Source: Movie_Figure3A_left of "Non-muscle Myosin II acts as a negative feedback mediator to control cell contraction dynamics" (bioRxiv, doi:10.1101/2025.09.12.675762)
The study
The authors use adherent human U2OS cells to study the signal network of GEF-H1, Rho and non-muscle Myosin II that controls local cell contraction. They combine simulations with perturbations of the Myosin-activating kinase ROCK1, including expression of a constitutively active form (CA-ROCK1).

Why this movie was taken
It is the control for a comparison with CA-ROCK1-expressing cells. One living U2OS cell on collagen-coated glass is filmed by TIRF microscopy, which shows only the zone close to the attached cell surface. Left panel, labelled Control: mCherry alone, a volume marker without CA-ROCK1. Right panel, labelled Myosin IIa: mCitrine-tagged non-muscle Myosin IIa heavy chain in the same cell. Both are greyscale. Imaging began 42 h after plating; one frame every 8 s (7.5 per min), printed clock 00:00 to 29:52 min:sec. Scale bar 10 µm. The legend does not say whether GEF-H1 expression or nocodazole was used to stimulate this cell.

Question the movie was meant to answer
Without CA-ROCK1, how is Myosin IIa arranged at the attached cell surface, and does that arrangement change over time?

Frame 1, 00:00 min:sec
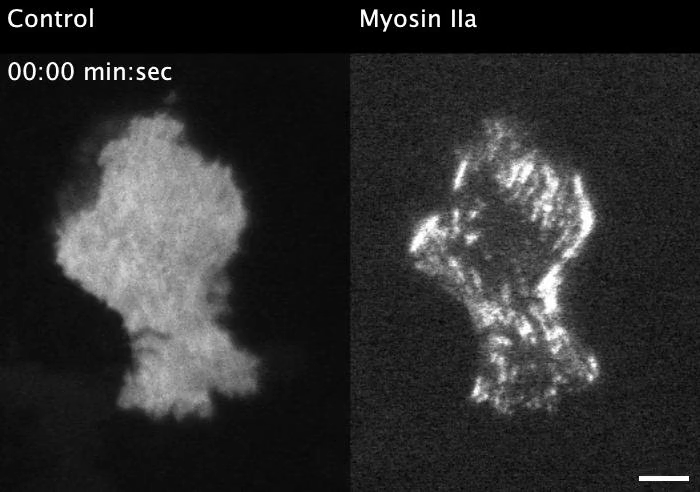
This U2OS cell pulls on its collagen substrate with non-muscle Myosin IIa, whose molecules assemble into bipolar filaments that slide actin filaments past one another. In general, Rho switches on ROCK, which raises phosphorylation of the myosin light chain, both directly and by inhibiting its phosphatase, and so promotes filament assembly and contraction. Earlier work in U2OS cells found that active Rho recruits its own activator, GEF-H1, while myosin feeds back with a delay to shut Rho off, so contraction can come in local pulses. This control keeps ROCK1 regulation free of CA-ROCK1, and asks whether myosin then stays in place or keeps redistributing.

At the start, the cell has concentrated its myosin in distinct structures. Long bundles line parts of the edge, especially the flank running into the narrow waist, and probably sit on contractile actin cables. Short, roughly parallel stripes fill one side of the broad lobe, while patches crowd the waist and dot the smaller lobe. The middle of the broad lobe holds little myosin, yet mCherry is fairly even there, so the membrane is close to the glass and the gap reflects myosin distribution rather than detachment. One frame cannot tell whether these are stable fibres or passing pulses.

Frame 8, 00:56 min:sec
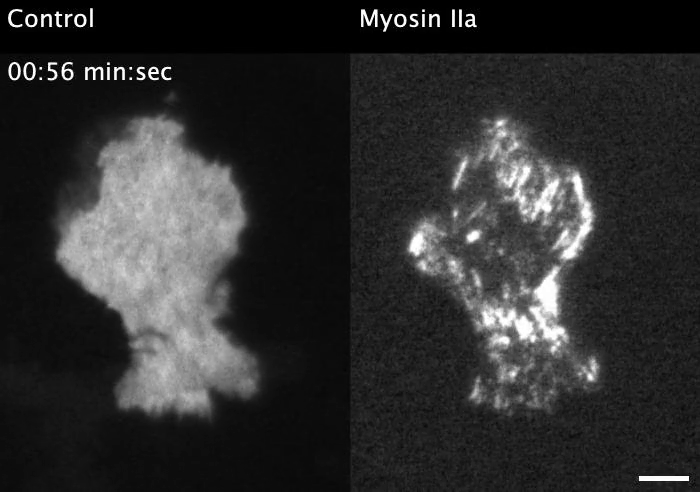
The cell redistributes its Myosin IIa within a minute while its outline barely moves, so myosin turns over faster here than the cell changes shape. At the waist, diffuse patches brighten and condense into compact blocks, mostly within the first half minute, and the junction with the flank cable fills in. Over the same interval, the bundle at the protruding corner of the broad lobe shortens and dims, and myosin thins in the smaller lobe. Because gains and losses occur side by side without matching mCherry changes, neither exposure nor membrane height explains them well.

The condensation probably combines new filament assembly with actin contraction sweeping existing filaments together; myosin alone cannot separate these, or show whether a Rho pulse came first. The flank cable and the short bundle on the opposite edge persist, while the stripes between them keep their orientation but rearrange, some merging into longer ones. So this cell holds both lasting cables and more labile clusters.

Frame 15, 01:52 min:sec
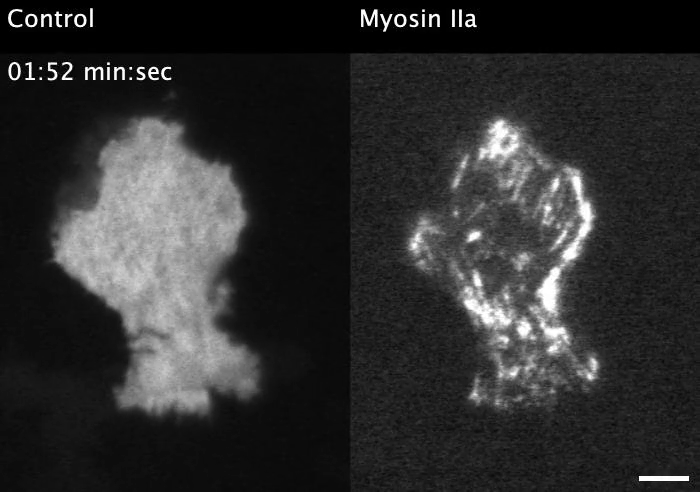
The cell now disperses some of the clusters it has just built and assembles a new one elsewhere, so much of its Myosin IIa works in local episodes lasting about a minute or two. The compact blocks at the waist loosen and dim, while myosin gathers along the waist edge opposite the flank cable. At the far tip of the broad lobe, scattered spots brighten steadily and condense into a small ring-like cluster. The nearby stripes thin and fade as this happens, though they do not visibly travel to the tip, so local disassembly there and new assembly at the tip probably contribute more than transport.

The protruding corner keeps losing myosin and its edge creeps slightly outward, perhaps because local tension has eased. The flank cable persists and becomes more continuous across its former thin point near the waist. mCherry stays even, again arguing against changes in membrane height. Separate rises and falls fit local Rho activation with delayed inhibition, but Rho is not visible and no site has yet repeated.

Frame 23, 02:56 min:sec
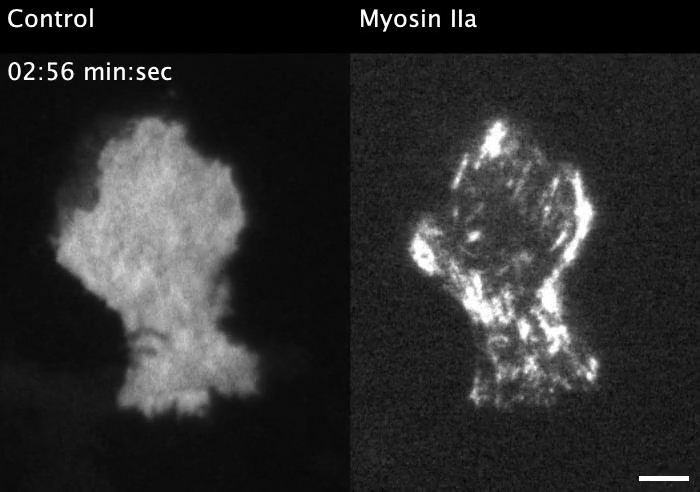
The cell rebuilds a myosin cluster at the protruding corner of the broad lobe, where an earlier bundle had dispersed, so this cortical site can be used again within about three minutes. Myosin IIa gathers there progressively, from loose patches into a compact block, and the corner's mCherry outline draws back slightly after its earlier outward creep. This fits renewed local contraction, probably by fresh filament assembly and inward pulling of actin. One return supports Rho activation followed by delayed inhibition and recovery, but does not establish a regular rhythm.

At the far tip, the ring-like cluster closes into a dense, elongated mass while myosin on its flank-cable side fades, as expected if the actin network is contracting inward, although uneven filament loss could look similar. The stripes behind it thin further, mostly late in the interval. Myosin at the waist edge opposite the flank cable consolidates, whereas the cable itself persists and thickens midway, perhaps because sustained tension stabilises its filaments.

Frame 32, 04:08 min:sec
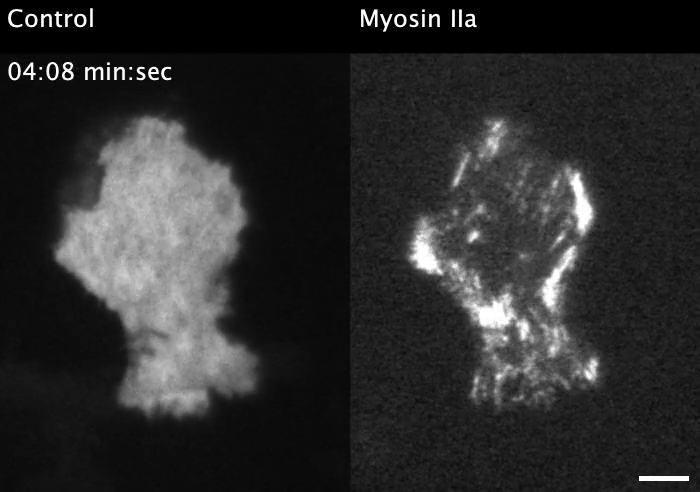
The cell now disperses the dense myosin mass at the far tip of the broad lobe, ending an episode of roughly two to three minutes. The mass dims steadily and breaks into spots while the tip's mCherry outline stays put, so filaments have probably disassembled rather than lifted from the glass. This fits delayed shut-off of Rho by myosin, though phosphatase activity alone could do the same.

Meanwhile the protruding corner fills its central hole to form a solid cluster, so neighbouring sites are in different phases. On the waist edge opposite the flank cable, myosin thins on the corner side and condenses at the narrowest part, probably by both sweeping and local turnover. Blocks on the cable side of the waist disperse.

The flank cable thins below its thickest part and, late in the interval, nearly splits into two bright segments. Its persistence therefore does not mean fixed continuity; local filament loss or slippage could explain the gap, and the outline shows no obvious recoil.

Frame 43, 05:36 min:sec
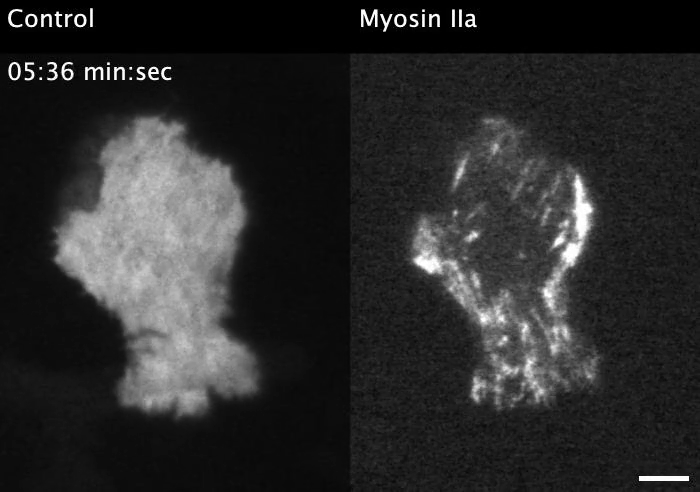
The cell now disperses myosin clusters at the waist, the protruding corner and the far tip while repairing its flank cable, so it lets short-lived clusters go but restores a lasting structure. The block at the narrowest part of the waist fades steadily into short streaks. mCherry there hardly changes, so filament loss explains this better than lift-off from the glass.

The protruding corner has now lost, rebuilt and again lost much of its myosin, leaving a compact remnant on its waist-facing edge. Its tip-facing margin is first drawn in by about 0.6 µm until about 04:56, then returns by a similar amount once myosin there has thinned. The outward phase repeats the earlier pairing of myosin loss with edge advance, strengthening the link to lower local tension, though it does not prove cause.

The flank cable's gap stays open until about 05:00 and closes by about 05:28. The cable then thins toward the waist, while a stripe beside the join brightens. Filaments probably assemble at the join or slide into it; load on the weakened stretch may favour either. The gap was therefore a brief thinning, not a lasting break.

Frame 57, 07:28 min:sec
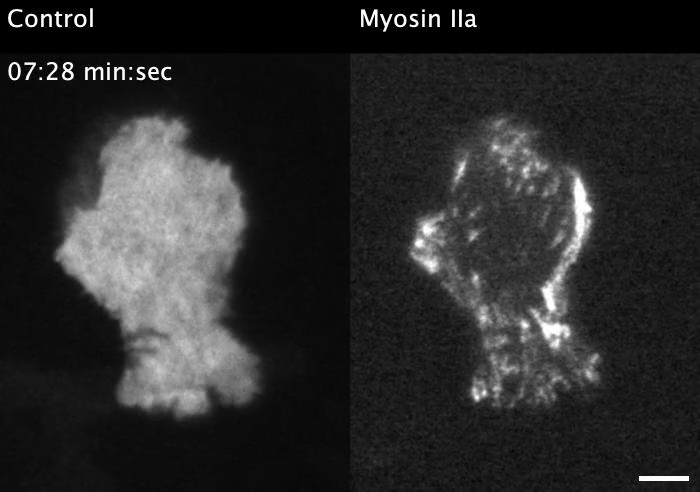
The cell rebuilds Myosin IIa clusters at sites it had emptied, now at several places and out of step. At the protruding corner, the remnant disperses first, while myosin briefly strengthens along the adjoining waist edge. That edge then fades as bright spots gather at the corner again. The corner's apex and tip-facing margin creep out until about 06:10, then draw back by 0.7 to 0.9 µm as myosin returns. This second visible rebuilding, about four and a half minutes after the first, strengthens the case for repeated Rho activation, delayed inhibition and recovery. The handover could reflect a spreading signal or local turnover, since no clear stream of myosin links the sites.

The far tip regains scattered spots, and more appear behind it where aligned stripes had faded, consistent with fresh filament assembly. The tip also widens by about 2 µm on the short-bundle side, so the cell extends this edge while its myosin is still sparse. On the cable side of the waist, loose patches condense late into a compact block, again without a matching mCherry change.

The flank cable becomes more even and continuous down to the waist as the stripes beside it fade. Its filaments have probably redistributed along the cable, with local assembly helping, so it persists by remodelling.

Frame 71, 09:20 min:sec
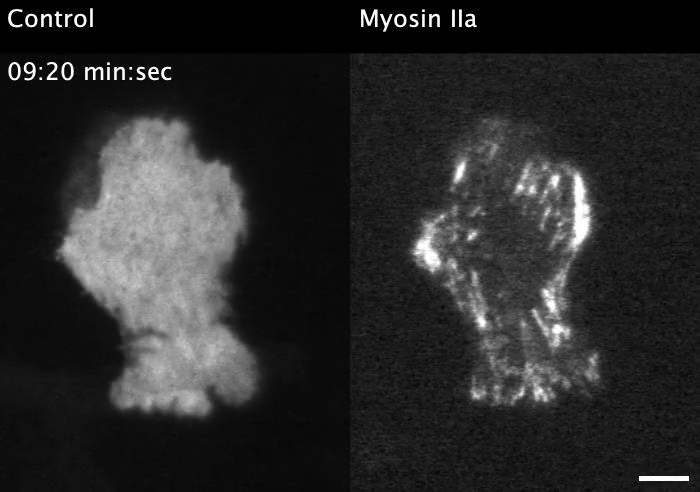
The cell now organises much of its Myosin IIa into aligned fibres as the outermost clusters disperse. Spots at the far tip fade while those behind it condense within about a minute into short stripes beside the upper flank cable, which then loosen and extend toward the lobe's centre. New filaments probably assemble along existing actin bundles there, while inward actin flow could carry some from the tip. The mCherry notch between tip and flank begins to fill in from about 08:30. Along the waist edge opposite the flank cable, loose patches likewise become long parallel strands, probably as tension aligns them.

At the protruding corner, myosin first builds along the tip-facing margin, then packs into a dense block at the apex late in the interval. The apex and the waist-facing margin draw in by roughly 0.7 µm from about 08:10, so this accumulation goes with retraction, probably because the actomyosin there pulls the edge inward.

The compact block on the cable side of the waist disperses within about a minute and a half. The flank cable thickens midway but thins toward the waist, so its recent evenness was temporary.

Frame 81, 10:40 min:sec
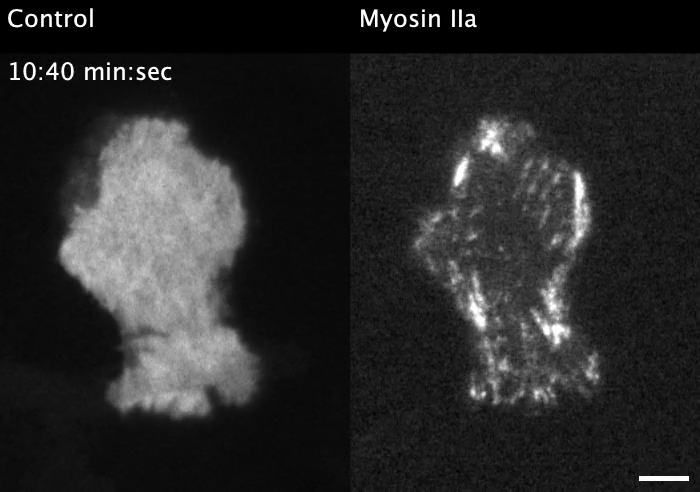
The cell now disperses the corner cluster and rebuilds one at the far tip, so myosin assembly again shifts between cortical sites. The dense block at the protruding corner loosens and fades to a faint edge network within about 80 seconds. At the tip, spots appear around 10:00 and brighten quickly into a compact cluster, more than seven minutes after the dense mass there and with only scattered spots in between, so this site is also reusable. The corner is already fading before the tip brightens and no myosin stream links them, which favours separate local turnover, though competition for a shared pool is possible.

The corner's apex and waist-facing margin, most drawn in near 09:30, creep back out by about 0.3 µm, again pairing myosin loss with edge advance. The notch between tip and flank finishes filling in by about 10:00.

Strands along the waist edge opposite the flank cable condense at their waist end, while the cable narrows and dims but persists. From about 09:50 the free edge between flank and waist starts to draw in, by about 1 µm so far. A faint mCherry haze stays behind, so part of this edge may be lifting from the glass, which could add to the myosin loss there.

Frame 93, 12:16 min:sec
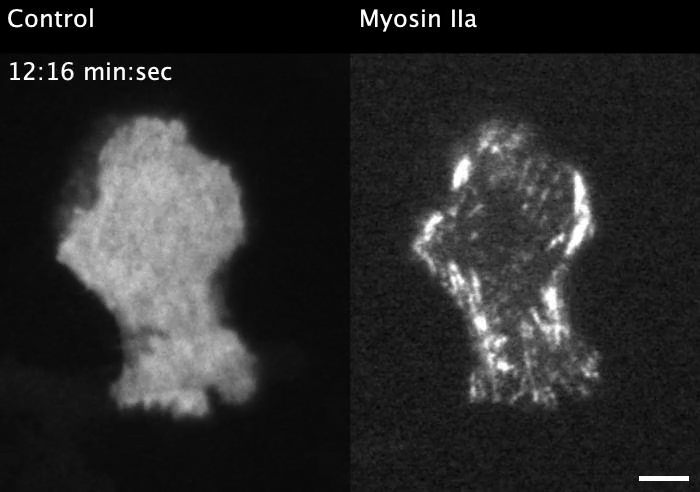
The cell rebuilds myosin at the protruding corner for a third time, about three minutes after the last dense block there. Myosin IIa strengthens steadily from about 11:28, now as a band along the tip-facing margin and around the apex. The mCherry apex advances slightly and sharpens, while the waist-facing margin draws in by about 0.7 µm, so myosin gain does not retract the whole corner; the band may pull along the margin between adhesions.

The far-tip cluster breaks up in the meantime. It spreads inward as loose spots until about 11:44, then fades, ending a roughly two-minute episode. Inward actin flow may carry some filaments before they disassemble. Tip and corner again exchange places, but the earlier rebuilding at 7:28 does not fit strict alternation.

The flank cable thickens in its lower half and a short stripe beside it brightens, and the short bundle opposite reaches its strongest yet. Filaments probably assemble or slide into these edge cables. At the cable's waist end a block builds by about 11:12 and then starts to fade, while the link above it thins. The mCherry edge there keeps drawing in and dimming. Across the waist, the condensed strand end loosens and new blocks form nearer the smaller lobe.

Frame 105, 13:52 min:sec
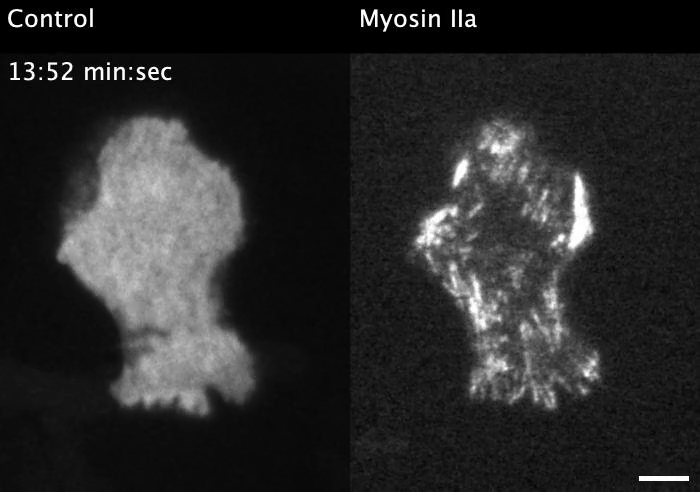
The cell rebuilds myosin at the far tip while the protruding corner stays loaded, so the two sites can be active together and their earlier exchange was not obligatory. Spots at the tip brighten mainly after about 13:20, roughly three and a half minutes after the last rebuilding began there. This fits recurrent local Rho excitation and weakens the idea of competition for a limited myosin pool. At the corner, the edge band broadens inward into a patchy cluster, probably through new assembly plus inward actin flow. The tip-facing margin draws in by about 0.7 µm from about 12:40, so this larger build-up does go with retraction.

On the cable side of the waist, the compact block disperses within about 50 seconds. The flank cable consolidates into a dense wedge as its link to the waist fades, perhaps by drawing filaments together. Stripes beside it brighten late, and sparse spots appear in the formerly dim centre above the waist. mCherry along the receding edge between flank and waist also keeps dimming, so myosin loss right there could partly reflect membrane lifting.

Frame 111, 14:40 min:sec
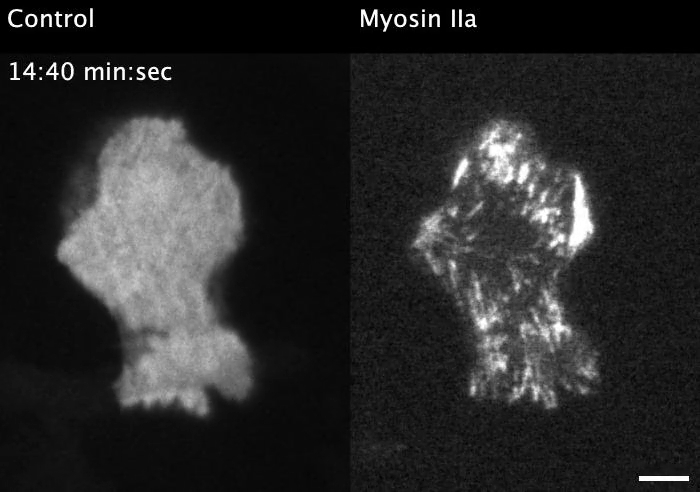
The cell now disperses the protruding-corner cluster while building a broad arc of myosin from the far tip to the flank cable, so the shared active phase of tip and corner is brief. At the corner, the dense edge band fades steadily, most clearly after about 14:16, into a loose fan of fine strands pointing inward. Its filaments are probably disassembling faster than they are replaced, leaving those on thin actin bundles easier to see. The mCherry apex blunts slightly, and the tip-facing margin keeps drawing in by about 0.5 µm, so retraction here outlasts the myosin peak.

Myosin at the tip brightens and extends inward, while the stripes beside the upper flank cable strengthen almost in place. That favours local assembly there over transport from the tip, although a spreading Rho signal could coordinate both. The lobe's centre stays nearly empty, as if activation is confined to its margins.

Strands along the waist edge opposite the cable thin and break into spots, and a compact block forms on the cable side of the waist, somewhat lower than the last one and about a minute and a half after that one dispersed. The flank cable itself barely changes.

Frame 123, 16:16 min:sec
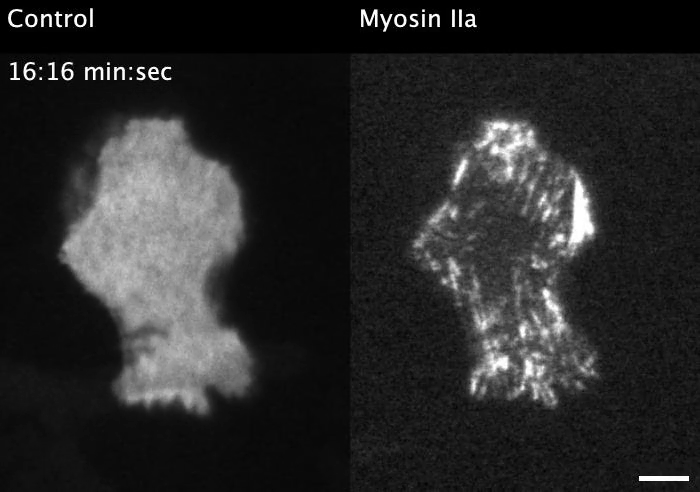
The cell now shifts its far-tip myosin toward the margin instead of gathering it inward. The inner part of the cluster dims, an open ring shows by about 15:28, and the brightest filaments end up along the outer rim. Inward actin flow would carry filaments the other way, so disassembly inside and new assembly at the rim probably explain this. The mCherry outline of the tip narrows slightly, consistent with the rim tightening.

The protruding corner loses its fan, then briefly builds a band along its tip-facing margin that peaks near 15:44 and fades within about half a minute. Apex and tip-facing margin are both drawn in by nearly 0.5 µm over the interval, so even this small rebuilding accompanies retraction. It follows the last dispersal by only about a minute, again arguing against a fixed period.

Beside the persisting flank cable, patches resolve into thin parallel stripes, probably as filaments spread along actin bundles. The cable-side waist block loosens into strands that stay fairly bright. The mCherry edge above it is still drawn in with a faint haze outside it, so membrane lifting there remains possible.

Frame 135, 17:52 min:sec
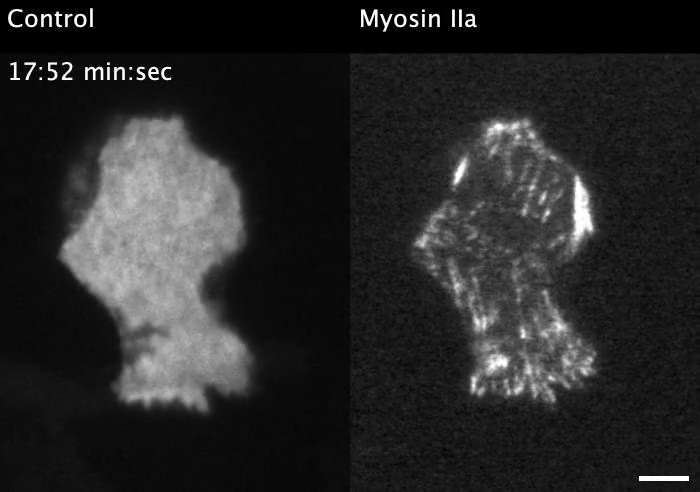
The cell now lets most myosin clusters in the broad lobe and waist run down into thin, aligned strands, while the protruding corner rebuilds modestly and the smaller lobe stays loaded. At the far tip the inner network fades and a weaker rim remains, so the tightening seen earlier is not sustained. Stripes beside the flank cable become fewer and better separated, then dim late, probably because filaments on established actin bundles outlast those in the looser network between them.

Along both sides of the waist, patches resolve into long strands by about 17:04 to 17:20 and then weaken. Clusters joining the waist to the flank cable also fade, and the mCherry edge there becomes more deeply indented. The strands may have pulled this edge inward, but partial lifting from the glass is possible and could contribute to the local myosin loss.

At the corner, a band gathers along the tip-facing margin around 17:04, then spreads inward as faint streaks. That margin is drawn in by about 0.5 µm, while the apex ends nearly where it began. Myosin in the smaller lobe reaches its highest level near 17:12 and then builds at its cable-side corner, as its free lower margin keeps edging inward, probably under this load. The flank cable narrows slightly but, like the short bundle opposite, persists.

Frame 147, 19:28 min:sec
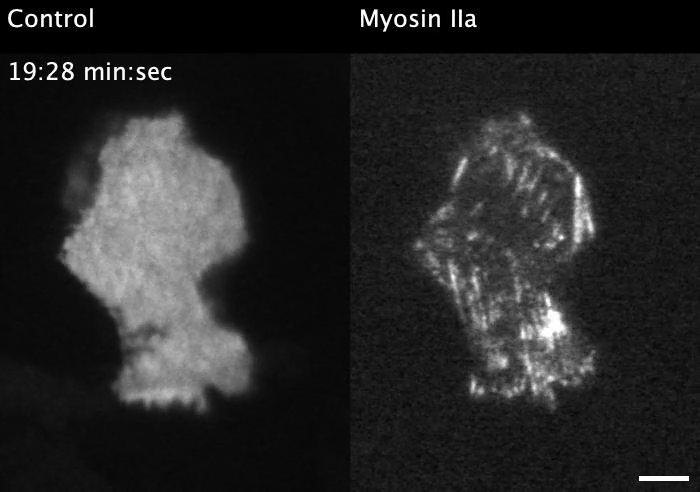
The cell shifts its strongest Myosin IIa assembly to the cable side of the waist, while clusters at the far tip and protruding corner run down. Short strands at the waist thicken from about 18:40 and merge into a dense block by 19:28, about five minutes after the last block formed there. mCherry shows no matching rise, so new filaments, probably pulled together by local contraction, explain this better than closer contact with the glass.

At the far tip, the rim holds until about 18:08, then fades within about half a minute, leaving a small focus at its flank-side end. The corner's myosin peaks near 18:40 to 18:56 along its waist-facing edge, with the apex drawn in by about half a micrometre, and then disperses, leaving a slightly blunter mCherry apex. A faint row of spots also crosses the base of the broad lobe and breaks up, perhaps a short-lived actin arc.

The flank cable opens into two diverging strands and dims, as does the short bundle opposite. Spots gather beside the cable's lower end, so even these lasting structures exchange or rearrange filaments.

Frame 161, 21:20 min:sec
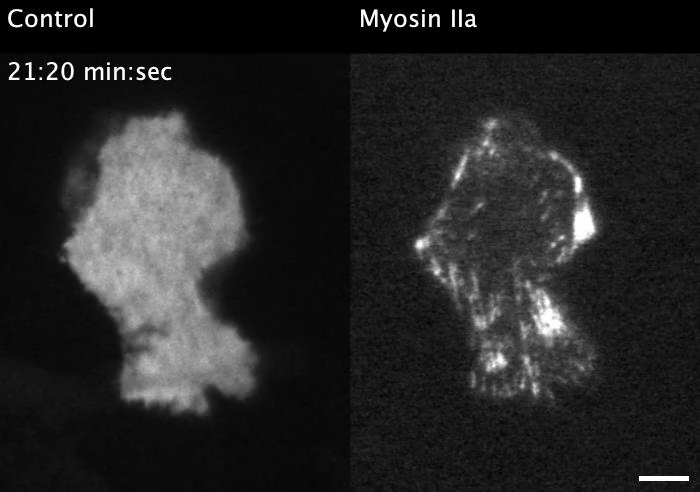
The cell now concentrates the broad lobe's Myosin IIa at its margins as the interior stripes fade. The flank cable's two diverging strands fill in between about 20:08 and 20:24, then become a dense wedge, the form the cable had before it splayed. The splaying was therefore not the start of disassembly; contraction probably draws filaments together while new ones assemble. The cable above stays continuous as a thinner arc.

At the protruding corner, a band builds along the tip-facing margin by 20:40, then shrinks into a bright focus at the apex. Inward actin flow would not carry filaments outward, so movement along the margin or local turnover is likelier. The mCherry apex draws back by about 0.9 µm from about 19:50, as if retracting under tension. The short bundle opposite the cable lengthens toward this corner.

The waist block elongates toward the broad lobe and loosens only late, outlasting several earlier blocks. Myosin thins on the cable side of the smaller lobe, whose edge creeps slightly outward, again pairing myosin loss with outward movement.

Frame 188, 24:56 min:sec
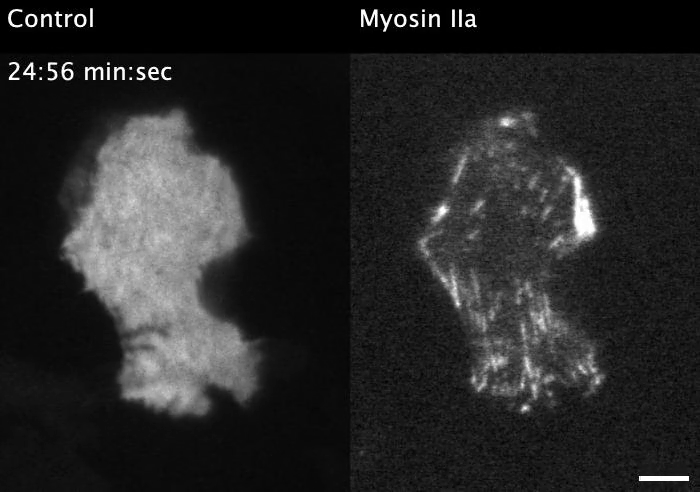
The cell tightens its flank cable again while a corner episode rises and falls. The dense wedge thins into separate strands by about 22:32, then refills into a thicker, straighter block by 24:56. This second splaying and refilling suggests that the cable also has pulses of filament assembly and contraction superimposed on its lasting structure. As it straightens, its upper arc fades and the mCherry notch toward the far tip deepens, consistent with cable tension drawing that edge inward.

At the protruding corner, the focus disperses by 21:52. Myosin then builds as a loop and parallel strands along the adjoining waist edge, strongest around 23:12 to 23:44, and fades to a thin outline. The mCherry edge there becomes more jagged, perhaps because contraction pulls it in between adhesions.

The cable-side waist block loosens into strands and fades, while myosin gathers at the smaller lobe's outer margin and, late, at the far tip, so active sites keep shifting without CA-ROCK1.

